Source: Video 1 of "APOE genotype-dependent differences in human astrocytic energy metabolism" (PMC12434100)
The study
The authors differentiate isogenic human iPSC lines (APOE knockout, APOE2, APOE3, APOE4) into astrocytes and compare their glycolysis, mitochondrial function and lactate handling.

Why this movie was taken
It illustrates fluorescence lifetime imaging of astrocytes transduced with the genetically encoded lactate sensor LiLac (two-photon, 128×128 pixels, 2.96 Hz), perfused with buffer at about 34 °C. Left: a graph of lifetime tau8 (ns, axis inverted, shorter lifetime upwards) against time in minutes, for KO (gray), E2 (green), E3 (blue) and E4 (red). Shaded bars mark 5 mM azide (inhibits mitochondrial function) and 2 µM AR-C (blocks monocarboxylate transporters). Right: intensity-merged lifetime image; the colour bar runs from red (high tau8, low lactate) to blue (low tau8, high lactate). A black arrow on the graph probably marks the time point of the image. The genotype imaged is not labelled in the frames supplied; no clock or scale bar is seen there.

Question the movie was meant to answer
Does intracellular lactate in the astrocytes change during each drug application, in which direction and how fast, and do the genotype traces differ?

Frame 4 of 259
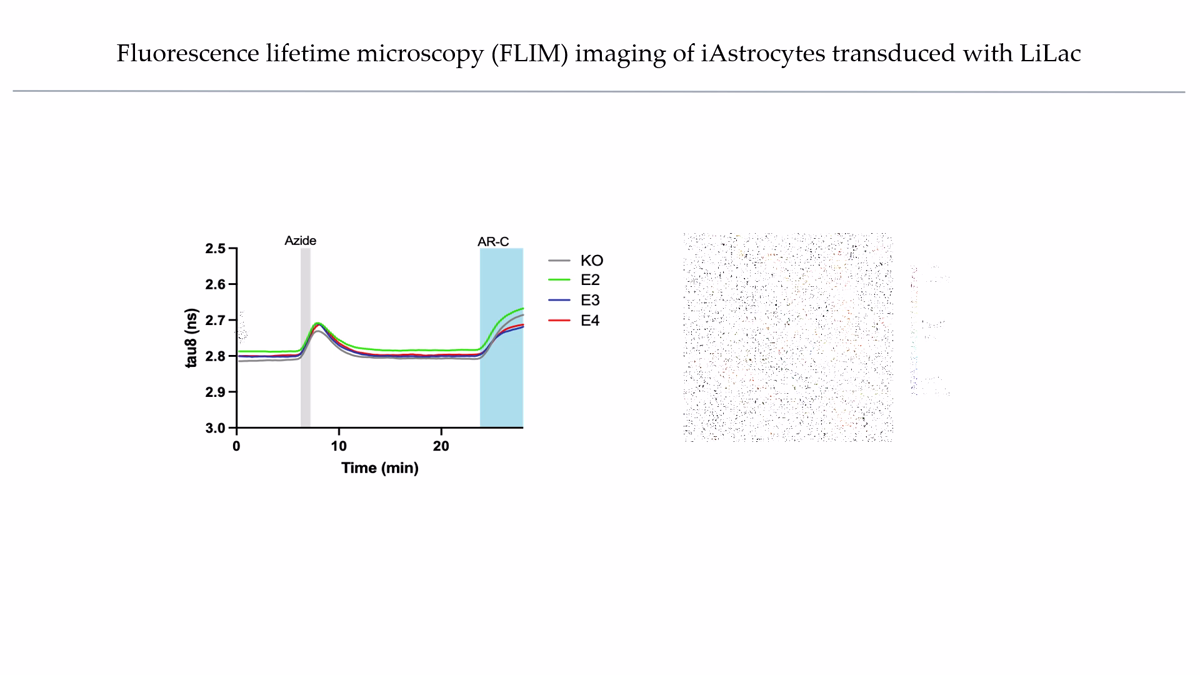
Human iPSC-derived astrocytes take up glucose, run glycolysis to pyruvate, and either oxidise the pyruvate in mitochondria or reduce it to lactate through lactate dehydrogenase. Monocarboxylate transporters carry lactate with a proton across the plasma membrane, so the cytosolic level that LiLac reports balances production, mitochondrial use and export. Lactate binding shortens the sensor's lifetime, a readout largely independent of how much sensor each cell expresses.

The two drugs push on different parts of this balance. Azide inhibits cytochrome oxidase, which should speed glycolysis and divert pyruvate and NADH towards lactate. AR-C blocks the transporters, so lactate still being made should be trapped if these cells are net exporters. Comparing isogenic lines asks whether APOE alters either process.

The astrocytes are probably at rest before azide, since a faint mark, likely the emerging time arrow, lies near time zero. The completed traces put all four genotypes on a steady baseline there, at about 2.79 ns for E2, 2.80 for E3 and E4 and 2.81 for KO, consistent with lactate production and removal in balance. These small offsets alone do not establish a genotype effect. The lifetime image is still fading in, so its speckle says nothing yet about individual cells.

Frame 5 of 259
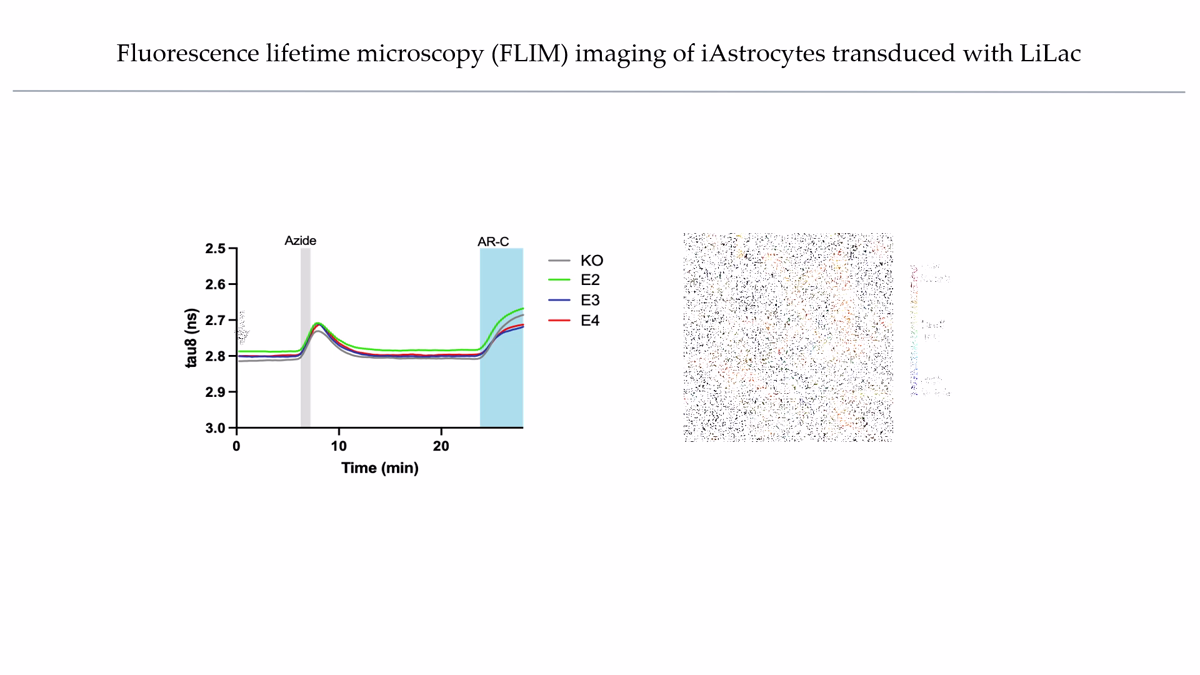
The astrocytes show no metabolic change over this interval. The added signal comes from the title-to-data dissolve, so it is not a rise in lactate or in sensor expression. The probable time mark is still near zero, before azide, where the four traces are flat.

What is new is a first hint of where LiLac sits. The coded pixels now cluster in loose patches against a dark background, probably sensor-expressing cell bodies or processes, and most of them fall toward the long-lifetime, low-lactate half of the scale. That would suit resting astrocytes that export or oxidise lactate about as fast as lactate dehydrogenase makes it, leaving much of the sensor unbound. The few shorter-lifetime pixels are too sparse to be read as lactate-rich cells. Cell outlines and differences between cells cannot be judged yet, and the unlabelled genotype prevents matching this field to one trace.

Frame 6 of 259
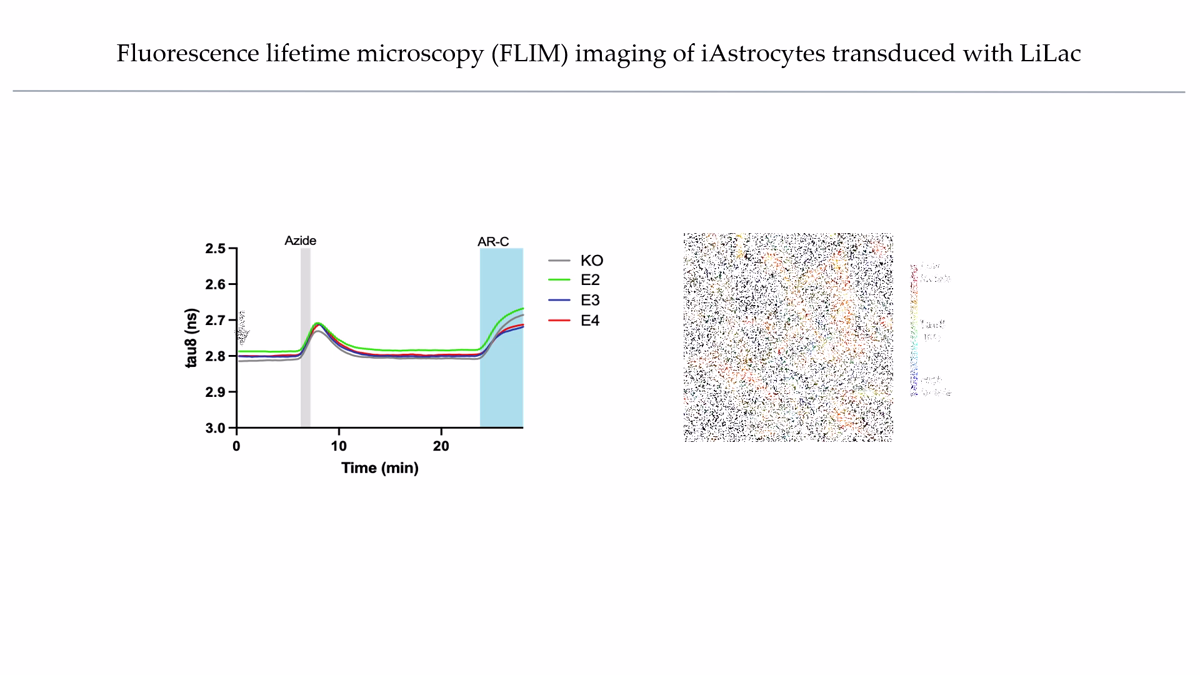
The astrocytes are still at rest, with no sign of a change in lactate. The image is still dissolving in, and the probable time mark stays near zero, before azide.

The clearer view strengthens the earlier reading of where LiLac sits. The same long-lifetime patches now join into elongated, partly connected bands, as expected for spread astrocytes with broad processes. Individual cell borders cannot yet be drawn. The dark gaps between bands could be cell-free or could hold astrocytes that took up little sensor, so they say nothing about lactate there. The bands keep to the low-lactate half of the scale, with no patch of cells standing out as lactate-rich.

A low, steady level does not mean that glycolysis is slow: brisk production matched by equally brisk export or oxidation would look the same. Resting lifetime therefore reports the balance, and blocking one route is needed to reveal the flux beneath it.

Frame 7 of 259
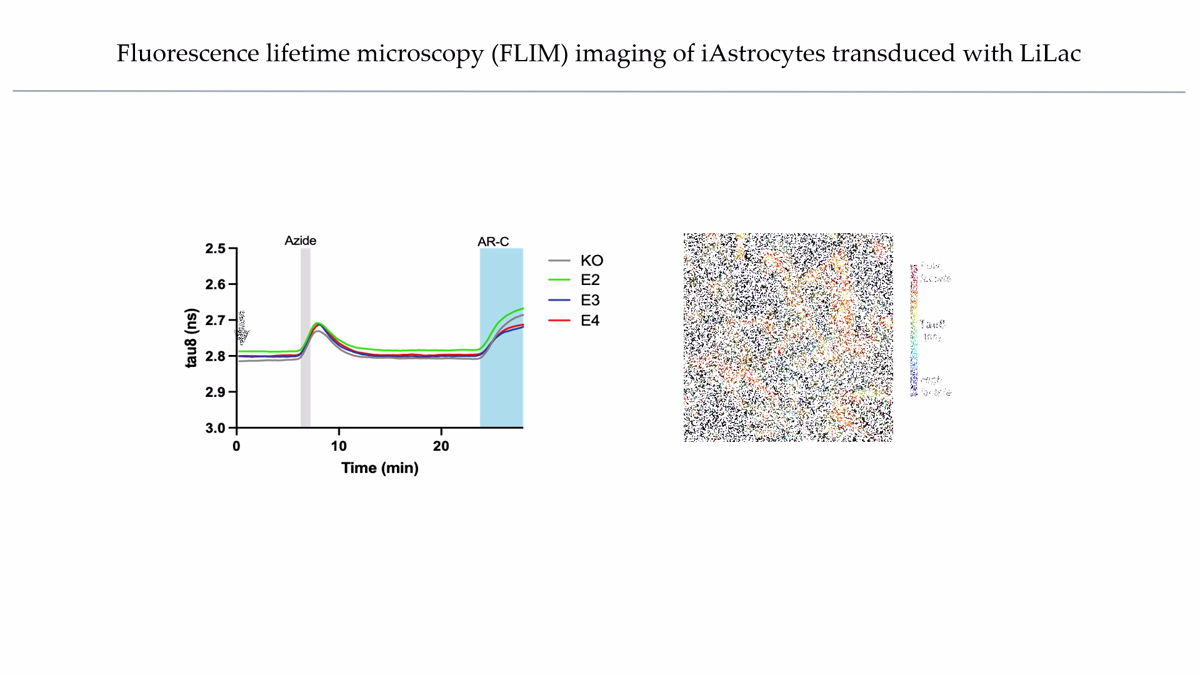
The astrocytes remain in their resting lactate balance. The probable time mark has not left the pre-azide baseline, and the clearer picture still comes from the dissolve rather than from a change in lactate or LiLac.

The sensor-bearing cells now look more like a loose network. Long bands meet at angles around darker gaps, consistent with neighbouring astrocytes touching through broad processes, although one branching cell could give the same pattern. Most bands share a similar long lifetime, which suggests that low resting lactate is common to the labelled cells rather than the average of very different ones. A narrow strip in one band sits nearer mid-scale. It could hold slightly more lactate, but few photons or the unfinished dissolve could produce the same shift.

If the cells do touch, gap junctions could help even out lactate, as known from other astrocyte preparations; nothing here tests that.

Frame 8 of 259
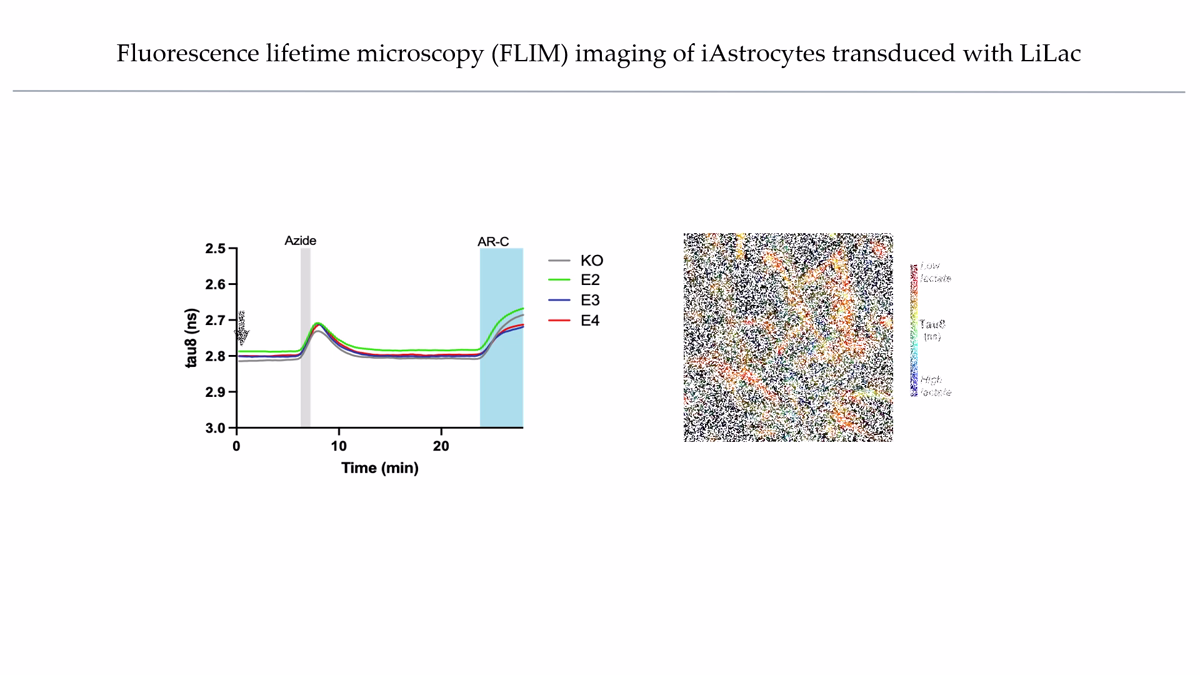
The astrocytes show no lactate response over this interval. The time mark now looks more like an arrow and still points to the first minute or so, well before azide, so the cells are still making and clearing lactate at matching rates. The sharper image again comes from the dissolve.

The narrow strip noted earlier keeps its mid-scale lifetime as more of its pixels appear, which makes the unfinished dissolve a less likely cause. A short band at the field edge also sits slightly toward shorter lifetime than the main network. These astrocytes or processes may hold a little more lactate, perhaps through faster glycolysis, less mitochondrial use or fewer transporters. Low photon counts or background fluorescence mixed into thin processes could still explain both. If the difference is real, it should persist through later baseline images, and the response to transporter block could help separate fast production from slow export.

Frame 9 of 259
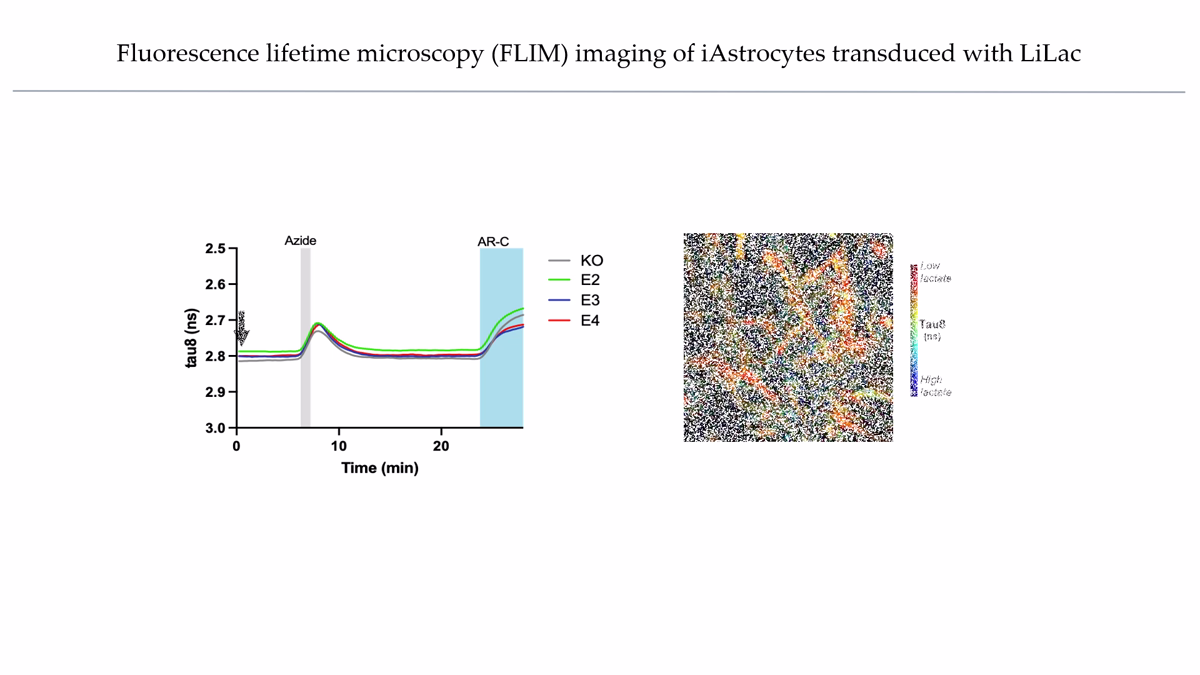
The astrocytes stay in their resting lactate balance. The time arrow, now easier to make out, still points within about the first minute, before azide, and the gain in detail is again the dissolve.

The narrow mid-scale strip now reads as a thin, gently curved process passing close to a long-lifetime, low-lactate patch. Lactate is small and should diffuse along a cell's cytosol within seconds to tens of seconds, so a steady step between the two would be hard to maintain inside one astrocyte. If the difference is real, the strip probably belongs to a separate cell that is poorly coupled to its neighbour. Otherwise, weak LiLac signal mixed with background fluorescence in a thin process remains a good explanation. The strip's persistence so far is weak evidence, because the dissolve may be revealing one unchanged image rather than repeated measurements.

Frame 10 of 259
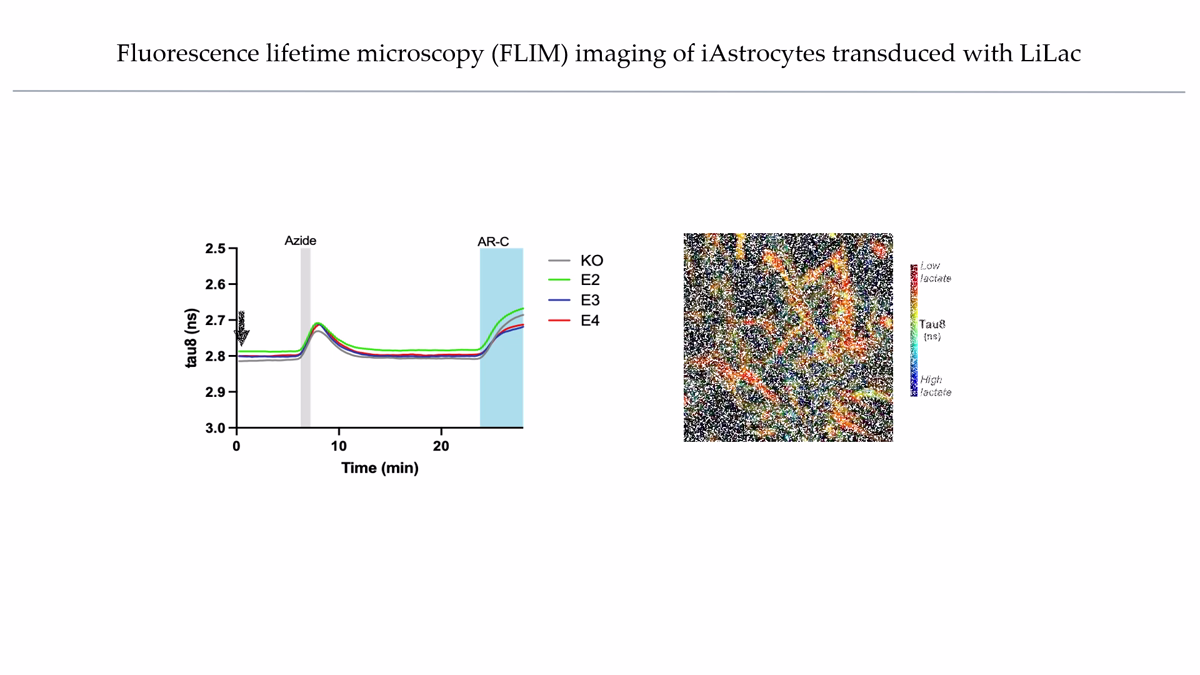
The astrocytes remain in their resting lactate balance, with no metabolic change over this interval. The time arrow still points to the first minute or so, before azide, and the extra detail again comes from the dissolve.

The clearer image now helps with the cell layout. Near the middle of the field, a long, thin process seems to meet or cross a shorter one, and both keep a similar long, low-lactate lifetime. A crossing would favour overlapping processes from neighbouring astrocytes over one branching cell, though the join is not resolved.

The gaps between bands hold dim pixels of mixed lifetime rather than a coherent short-lifetime patch. They are probably background or very weak LiLac signal, where few photons scatter the lifetime estimate, so they should not be read as lactate-rich cells. Brightness in this merged image mainly follows sensor amount and cell thickness; only the lifetime reports lactate.

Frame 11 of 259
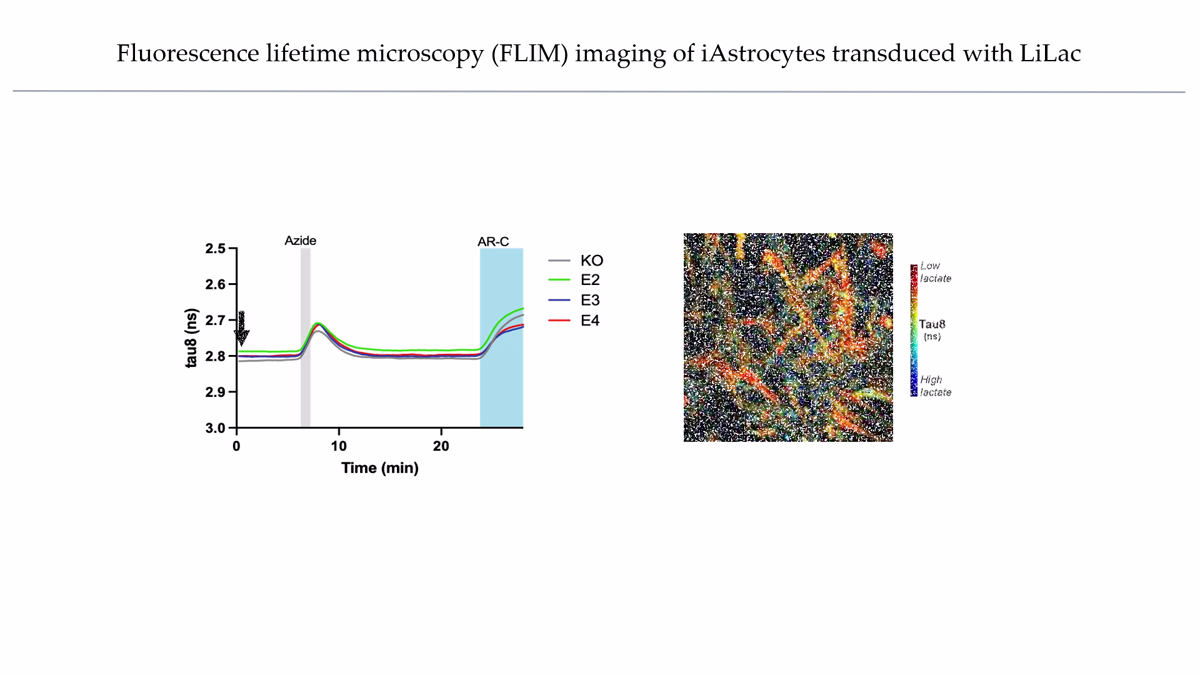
The astrocytes stay in their resting lactate balance. The time arrow still points to the first minute or so, before azide, and the small gain in clarity again comes from the dissolve.

Within the broad band of LiLac-labelled cell on one side of the network, isolated mid-scale pixels lie among mostly long-lifetime, low-lactate ones. These are unlikely to be lactate pockets: lactate should spread across neighbouring pixels within a fraction of a second, so such fine patches could not last in open cytosol. Photon-counting noise is the simpler explanation, which is why averaging over a whole cell gives a better estimate of its lactate. The narrow mid-scale process differs because its shift runs coherently along its length. Random noise alone is therefore less likely there, although background mixed into weak sensor signal could still produce it.

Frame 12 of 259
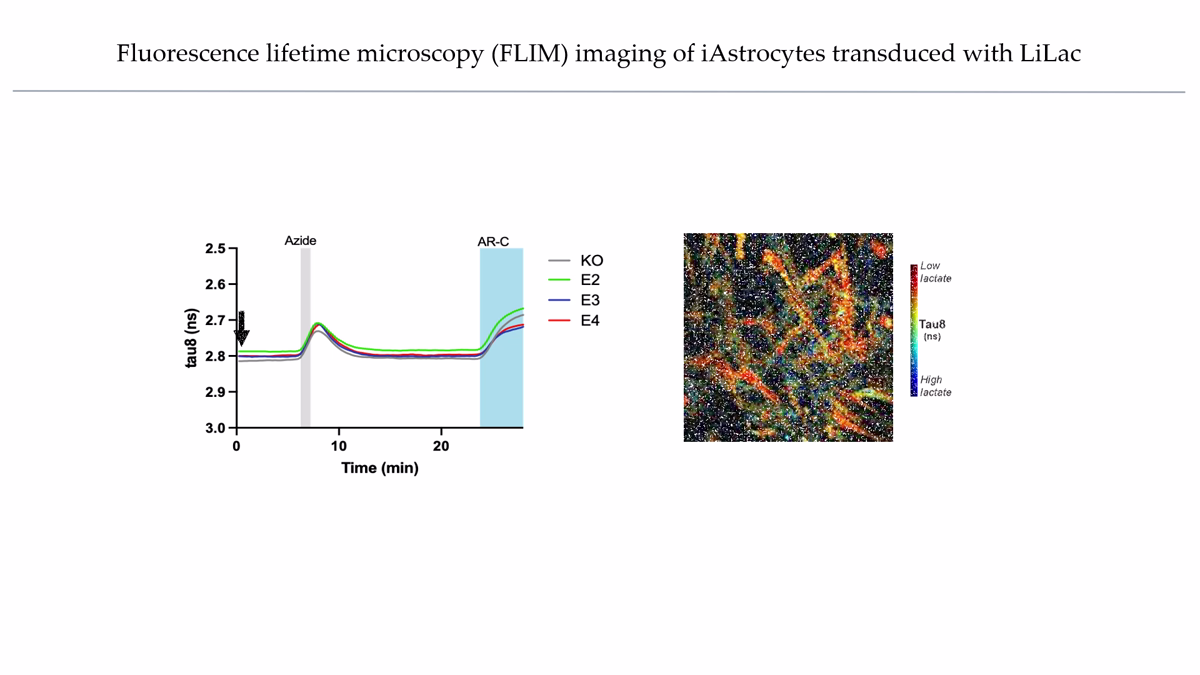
The astrocytes remain in their resting lactate balance. The arrow still points to the first minute or so, well before azide, and the clearer picture again comes from the dissolve, which is not yet complete.

The narrow mid-scale process now looks at least as bright as its long-lifetime neighbours, so the earlier suggestion of weak LiLac signal mixed with background becomes less convincing, although its lighter hue exaggerates brightness. A strong signal with a shorter lifetime leaves two main possibilities. The cell may really hold more lactate, or the structure may be an autofluorescent fibre or stressed cell whose light does not come from LiLac at all. A working sensor should shift further toward short lifetime when lactate rises, whereas autofluorescence should stay largely fixed. The coming azide exposure could therefore help separate them, unless LiLac in this cell is already close to saturation.

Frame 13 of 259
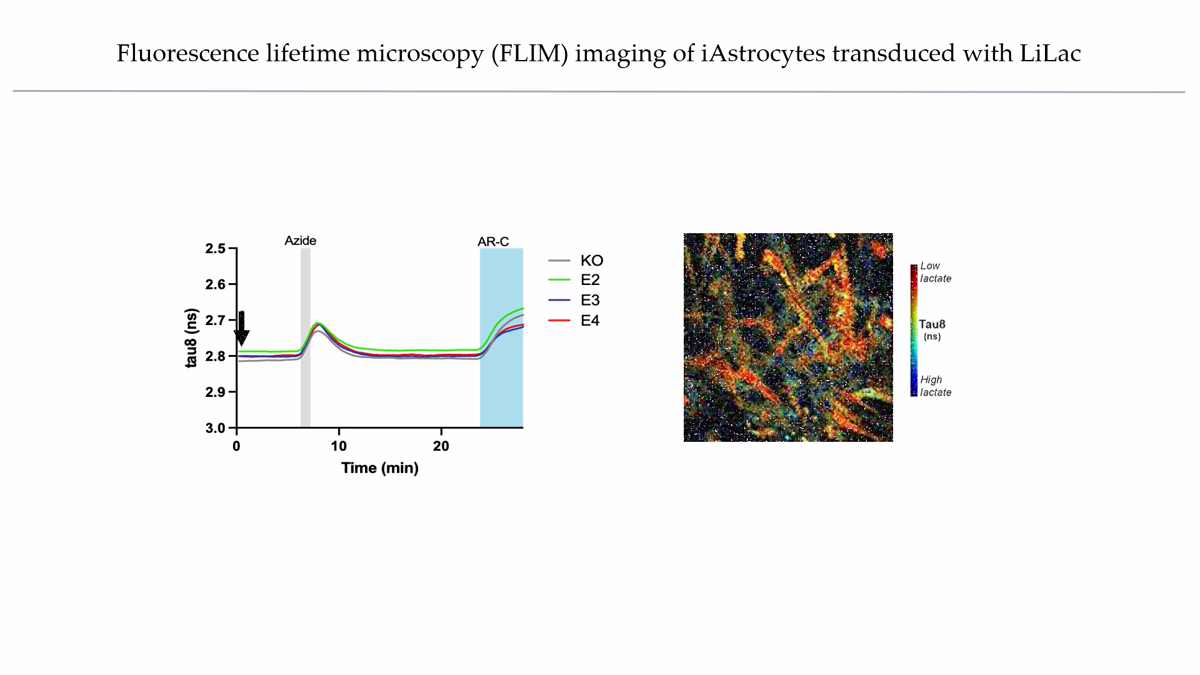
The astrocytes remain in their resting lactate balance. The arrow still points to the first minute or so, before azide, and the slightly cleaner image is the dissolve nearing its end.

Beside the mid-scale process, several thin, roughly parallel long-lifetime processes now separate from one another, as expected where elongated astrocytes lie side by side. All of them keep low lactate while sharing the same bath, so uneven perfusion is an unlikely cause of the one process that differs; the cause more probably lies within that cell or in non-sensor light. How much extra lactate its shift would represent cannot be judged, because the lifetime scale carries no numbers and so cannot be matched to the graph's azide response of only about 0.08 ns.

